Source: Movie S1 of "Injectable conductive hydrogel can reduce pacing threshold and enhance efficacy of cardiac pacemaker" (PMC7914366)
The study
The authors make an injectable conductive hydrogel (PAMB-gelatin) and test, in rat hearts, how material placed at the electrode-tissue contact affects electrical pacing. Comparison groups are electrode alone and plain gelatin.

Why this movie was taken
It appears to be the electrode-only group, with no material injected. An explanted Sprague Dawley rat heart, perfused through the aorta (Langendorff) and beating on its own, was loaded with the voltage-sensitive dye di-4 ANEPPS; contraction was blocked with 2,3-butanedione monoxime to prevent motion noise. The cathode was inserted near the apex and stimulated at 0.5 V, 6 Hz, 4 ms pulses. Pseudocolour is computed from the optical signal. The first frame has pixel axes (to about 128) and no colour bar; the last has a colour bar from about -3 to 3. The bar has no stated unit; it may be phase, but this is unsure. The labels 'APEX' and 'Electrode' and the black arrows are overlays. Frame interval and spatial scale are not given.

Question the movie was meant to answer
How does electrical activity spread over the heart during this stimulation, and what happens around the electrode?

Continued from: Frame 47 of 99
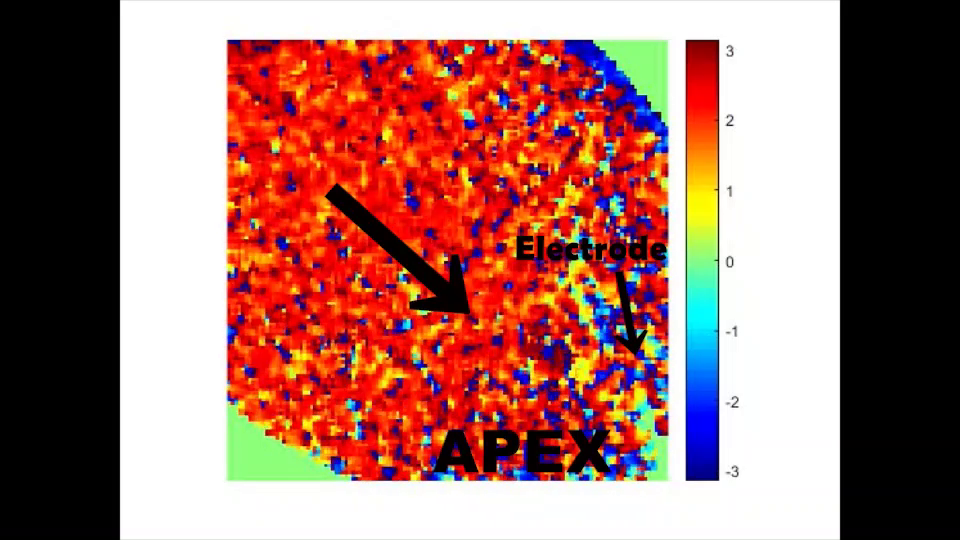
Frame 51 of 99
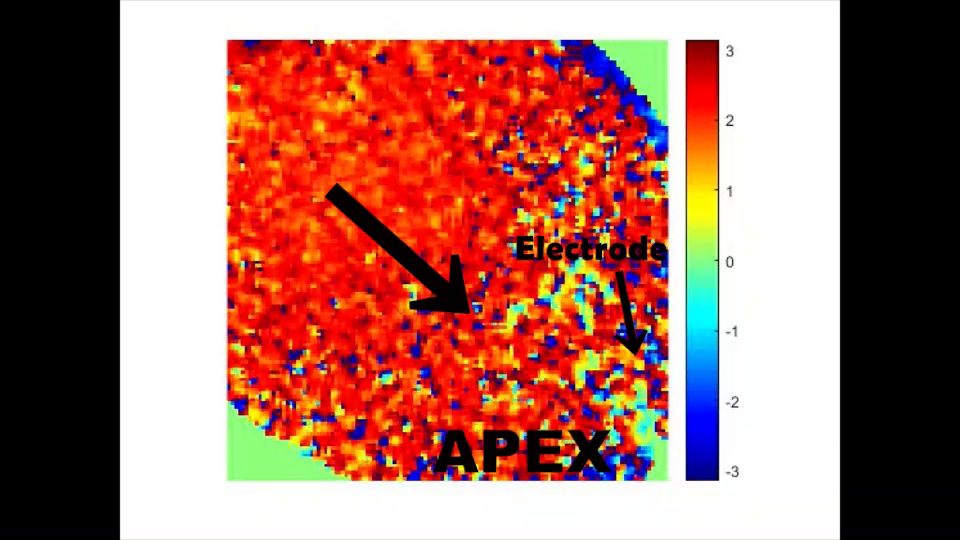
The muscle around the cathode now forms its first connected border with the main wall, although this is still not a wavefront. A ragged arc of values near 1, some sinking toward 0 and −0.5, lengthens from beside the contact toward the large arrow's tip, with looser patches continuing basally. On its cathode side, the low cluster shrinks and high values replace it, as expected if that muscle has wrapped past −π. Beyond the arc the wall stays near 2.2 to 2.3 with ever closer agreement, and its scattered low pixels almost disappear.

The arc could be a slow phase step between out-of-step muscle and its coupled neighbours, but the wall on its far side does not begin to follow, so spread out of the contact is not shown. Phase alone cannot tell a lead from a long lag, and a local artefact or filtered weak signal could also draw such a line. Capture remains unproven.

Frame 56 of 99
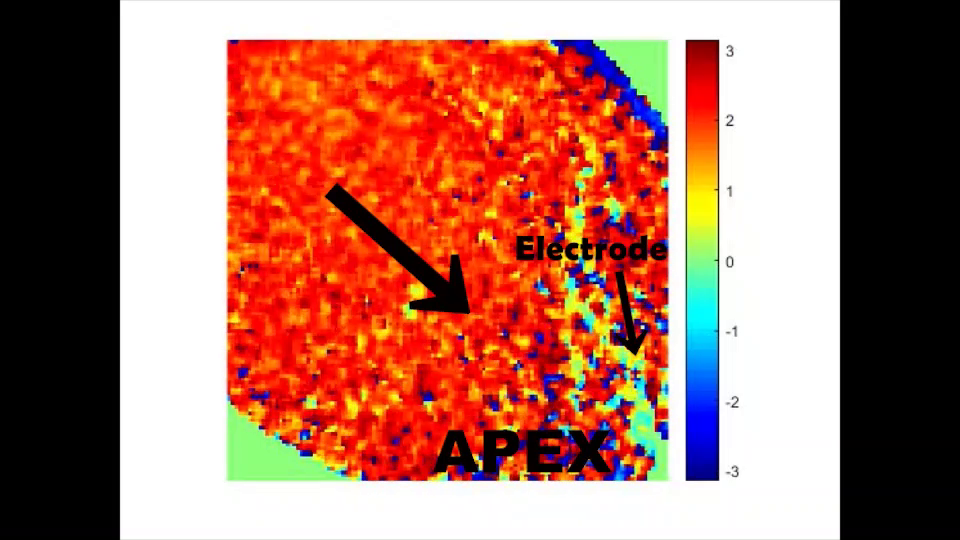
The out-of-step muscle is shrinking toward the cathode, because its outer patches rejoin the main wall. The wall end of the arc, beside the large arrow's tip, falls from about 1 through −1 and −2 to near −3, then reappears high and merges with the wall. What remains is a narrower, ragged band near 1 to −1, running from the basal flank through the contact's neighbourhood toward the apex.

This closing border is not a beat arriving through the wall. The main wall holds near 2.2 to 2.1 throughout and makes no step of its own, so it has not fired and then passed activity on. The patches instead seem to have run through an extra turn ahead of it and come back into step. That could be a local depolarization near the electrode that never recruited its neighbours, but where dye signal is weak, noise alone makes phase turn over in the same way.

Across the central and apical wall, low pixels thin out and values gather near 2, as in muscle sharing one stage. The strip at the contact stays mixed around 0.

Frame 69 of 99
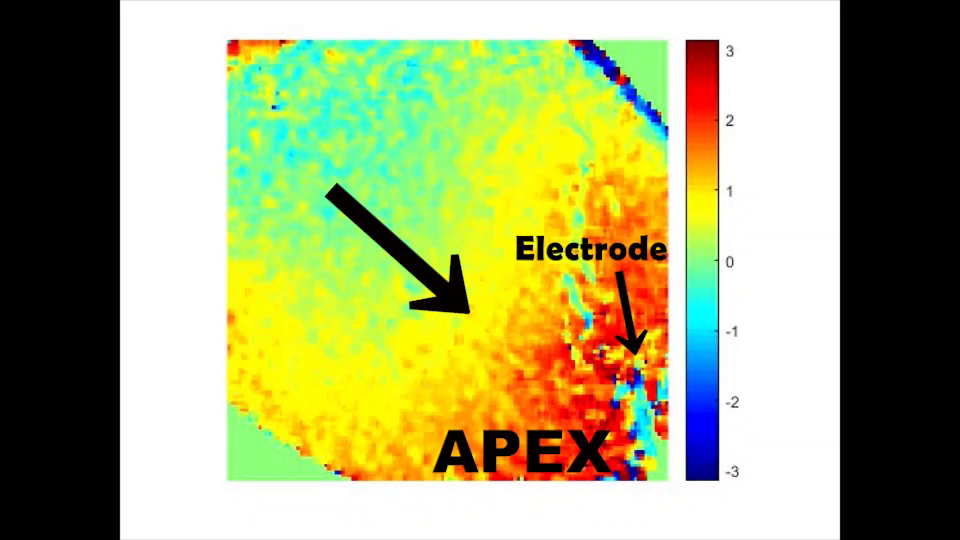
The ventricle is now carrying an organized wave, and it travels toward the cathode rather than away from it. Basal wall muscle moves first, falling from about 2 to 1 and then to 0 or just below. The central wall and opposite apical flank follow, reaching between 0.5 and 1, while muscle around the contact is still mostly near 2.

This smooth order fits myocytes recruiting one another through gap junctions. The grain fades as the wave develops, as expected when a real voltage change outgrows dye noise. The beat therefore probably began elsewhere, perhaps spontaneously, and the cathode did not capture this one; whether a pulse fell in this interval is unknown.

The old border near the contact shrinks to thin streaks as its surroundings join the wall's sequence. The strip stays mixed between 0 and −1. It had made the fall from about 2 to 0, the same fall that now marks activation in the wall, some thirty frames earlier and alone. That could be the local depolarization the authors' legend reports at the electrode, a response that failed to spread; poorly coupled or injured muscle, a vessel or an edge artefact remain possible.

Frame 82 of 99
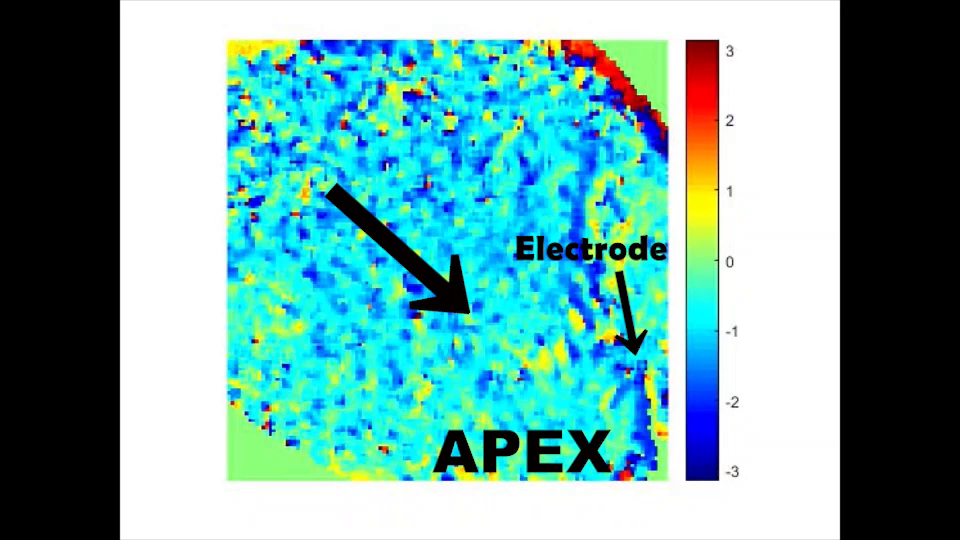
The activation wave finishes crossing the ventricle, and muscle around the cathode is the last to join. The basal and central wall move from about 0 toward −1 first, while tissue near the contact falls from 2 to 3, through 1, to around 0 or below. The shrinking high region closes on the electrode-side apex, as expected if coupled myocytes carried in a beat begun elsewhere. The cathode therefore did not start this beat, though one beat cannot show that every pulse fails.

The wall then slows near −1 and grain returns, densest basally and later toward the apex, roughly the order of activation. Myocytes have probably passed their fast upstroke into a slower stage, perhaps early repolarization, where noise disturbs phase more. Grain alone therefore need not mean resting muscle, as I suggested earlier.

The contact strip deepens toward −2 and a narrow basal streak does likewise, both remaining offset from their neighbours; injury, a vessel or edge motion could explain this.

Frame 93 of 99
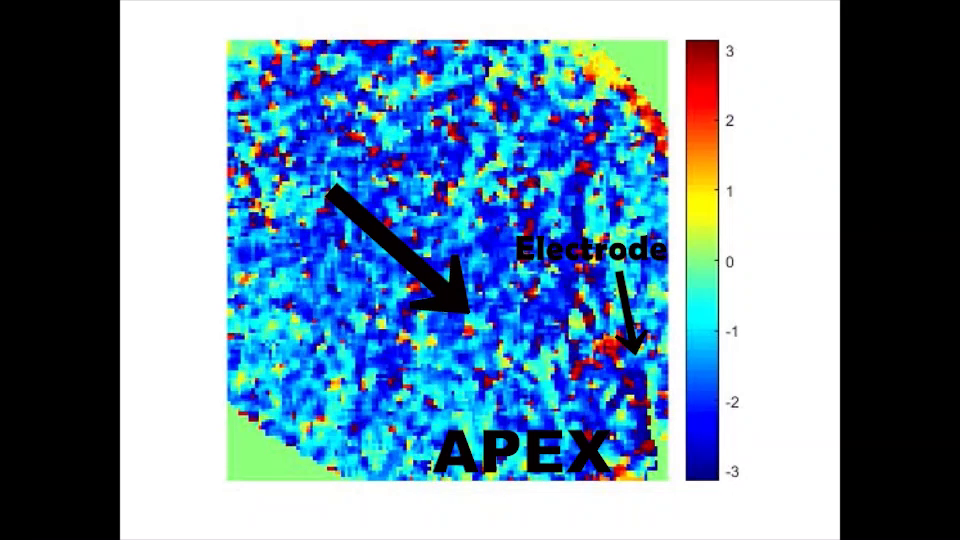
The ventricle is leaving the activated stage, probably repolarizing as potassium currents bring its myocytes back toward rest. The upper and central wall slides from about −0.9 to −1.8, with over half of it below −1.5, and a few scattered pixels reappear near +2 to +3 after wrapping past −π. The slide is slower than the fall during activation and has no travelling edge, as expected when each cell recovers on its own schedule. The apical flank away from the cathode stays nearer −1.4, so recovery only partly follows activation order.

Muscle beside the contact activated last, yet it has caught up with the wall: the strip reaches about −2.9 and a cluster beside it is among the first to wrap as a group. Shorter action potentials, injury or weak dye signal could explain this. No new wave leaves the cathode, so there is still no evidence of capture. The basal margin drifts down from about 2.5 toward 1, still out of step.

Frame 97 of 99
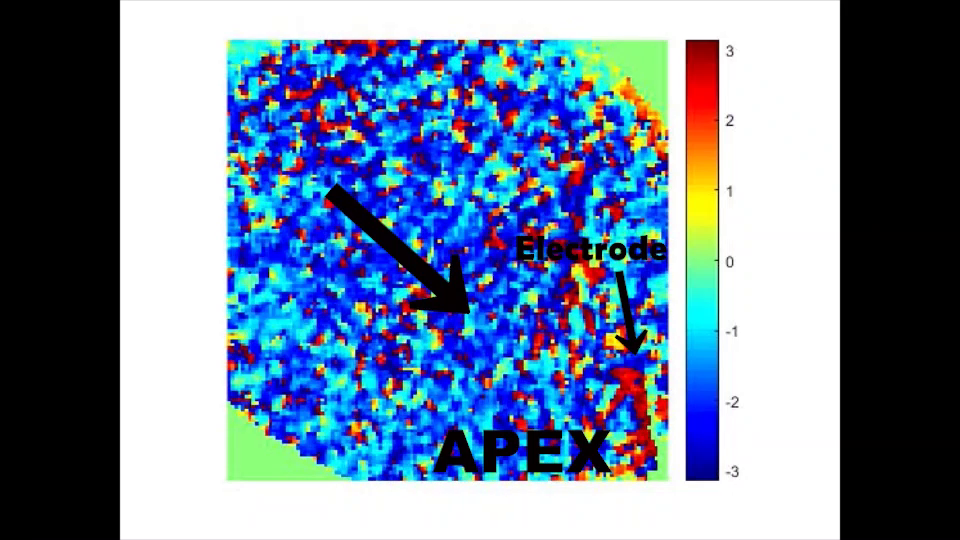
The ventricle continues its slow recovery. Across the upper and central wall, values sink to about −2.1 and more patches wrap past −π to near 2 to 3, without a moving edge, as expected if myocytes repolarize on their own schedules. The wall has not returned to its opening state, when most of it agreed near 1.8; it is still far from that stage. The apical flank away from the cathode lags near −1.7.

The strip at the contact flips almost as a unit from about −3 to near +3, and a ragged, branching streak running basally from it does likewise. The strip made this same crossing near the start, so it probably follows the heart's rhythm at an offset, through early recovery, injury, a coronary vessel or beat-locked edge motion. Its pixels disagreed too much in mid-movie to tell whether it made one turn or more in between. A stimulus artefact would fit only if pulses shared that period.

The flip does not spread as an activation front, so capture is still not shown.

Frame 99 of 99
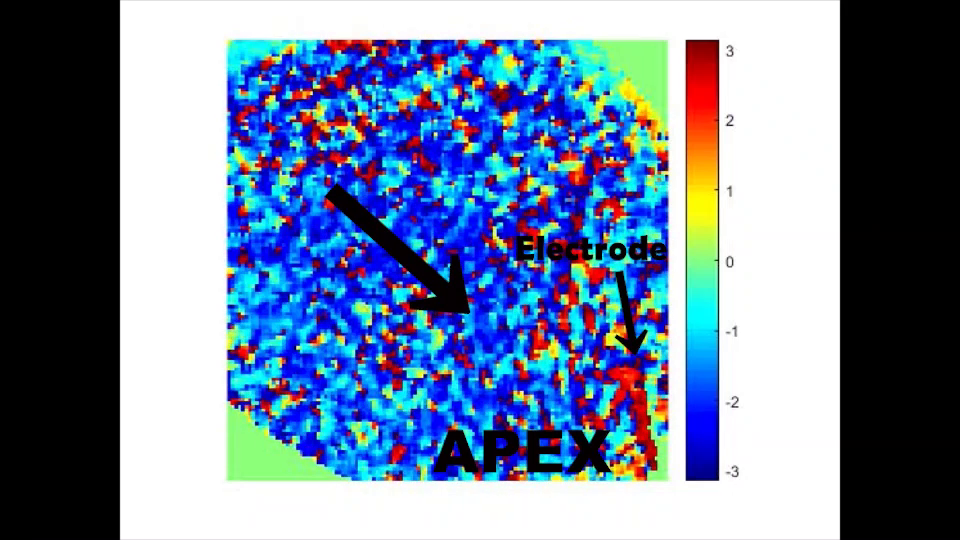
The ventricle stays in late recovery, and the movie ends before another activation wave arrives. Its myocytes are probably still settling toward rest: the central and upper wall hardly changes from about −2.1, a patchwork of −1 to −3 with a few more pixels wrapped to high values and no moving edge.

The contact strip, having crossed ±π, eases only slightly, from about 3 to 2.8. It again drifts downward as a unit, which supports a signal tied to the heart's rhythm, but its neighbours do not follow.

The one clear wave in this movie therefore ran through coupled myocytes toward the cathode, reaching that muscle last. That fits a spontaneous beat and ineffective pacing at the bare electrode, with at most a local response there. Without pulse timing or a frame interval, failure of every pulse remains unproven.

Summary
Rat ventricular myocytes pass each beat to their neighbours through gap junctions, and di-4 ANEPPS reports their voltage; the map behaves like phase, with values falling and wrapping past ±π. The frame interval is unknown, so times are frame numbers. The wall opens near 1.8 in fair agreement, then scatters by about frame 10 as noise outweighs voltage change. It regathers near 2.7 (frames 18-30) and eases to about 2 by frame 56, with no wavefront. Meanwhile a strip of tissue at the contact falls alone from about 2 to 0 (frames 22-38), and muscle around it stays disordered. By frame 56 that disorder shrinks toward the contact as its patches rejoin the wall. One organized wave then crosses the heart: the basal wall at about frame 65, the central wall at 69, the opposite apical flank at 71 and muscle around the cathode at 75-78. Sequential recruitment of coupled myocytes probably carries it. From frame 82 to 99 the wall drifts more slowly to about −2 and grain returns, probably as cells repolarize. The strip wraps past −π near frame 10 and again near 96. No front leaves the electrode.

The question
The movie answers partly. Activity spreads from the basal wall toward the electrode and apex, along the authors' arrow, and muscle around the cathode activates last. This beat therefore did not start at the cathode; a spontaneous beat with ineffective pacing is the likely explanation, and it fits the authors' legend, which says the stimulation did not change the heart's own rhythm. In the companion PAMB-gelatin heart a smooth front does leave the electrode side and cross the wall, so this kind of map can show capture; in the gelatin heart activity again runs toward the apex. Around this electrode, the strip's early fall may be the local depolarization the legend reports, but it recruits nothing, and noise or an edge effect cannot be excluded. Only one clear wave appears, and neither pulse timing nor frame interval is given, so the movie cannot show that every pulse failed, or that poor contact was the cause.

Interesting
1. The strip at the contact falls from about 2 to 0 some thirty frames before its neighbours, then waits near 0 until the wave passes (frames 22-76). It could be a local depolarization that failed to spread, injured muscle, a coronary vessel (its continuation branches basally) or beat-locked edge motion. Confidence is low. Ratiometric imaging before and after insertion, with the stimulus on and off and pulse markers recorded, would separate these; histology and connexin-43 staining would test injury.

2. Muscle beside the contact activates last, yet a cluster there wraps among the first (frames 82-93), while the opposite apical flank lags. Action potentials may be shorter near the electrode. Confidence is low to moderate, because phase is not a direct measure of duration. Unfiltered traces from many beats, with and without the electrode, would test this.

3. The wave runs from the base toward the apex. In most mouse hearts mapped in normal rhythm the left ventricle activates first near the apex, with breakthrough away from it in about 30% (PMC7957598). Here the beat may have such a higher breakthrough or an ectopic origin. Confidence is low, since only one surface and one beat are seen. An electrocardiogram and maps of the same heart before stimulation would show which.

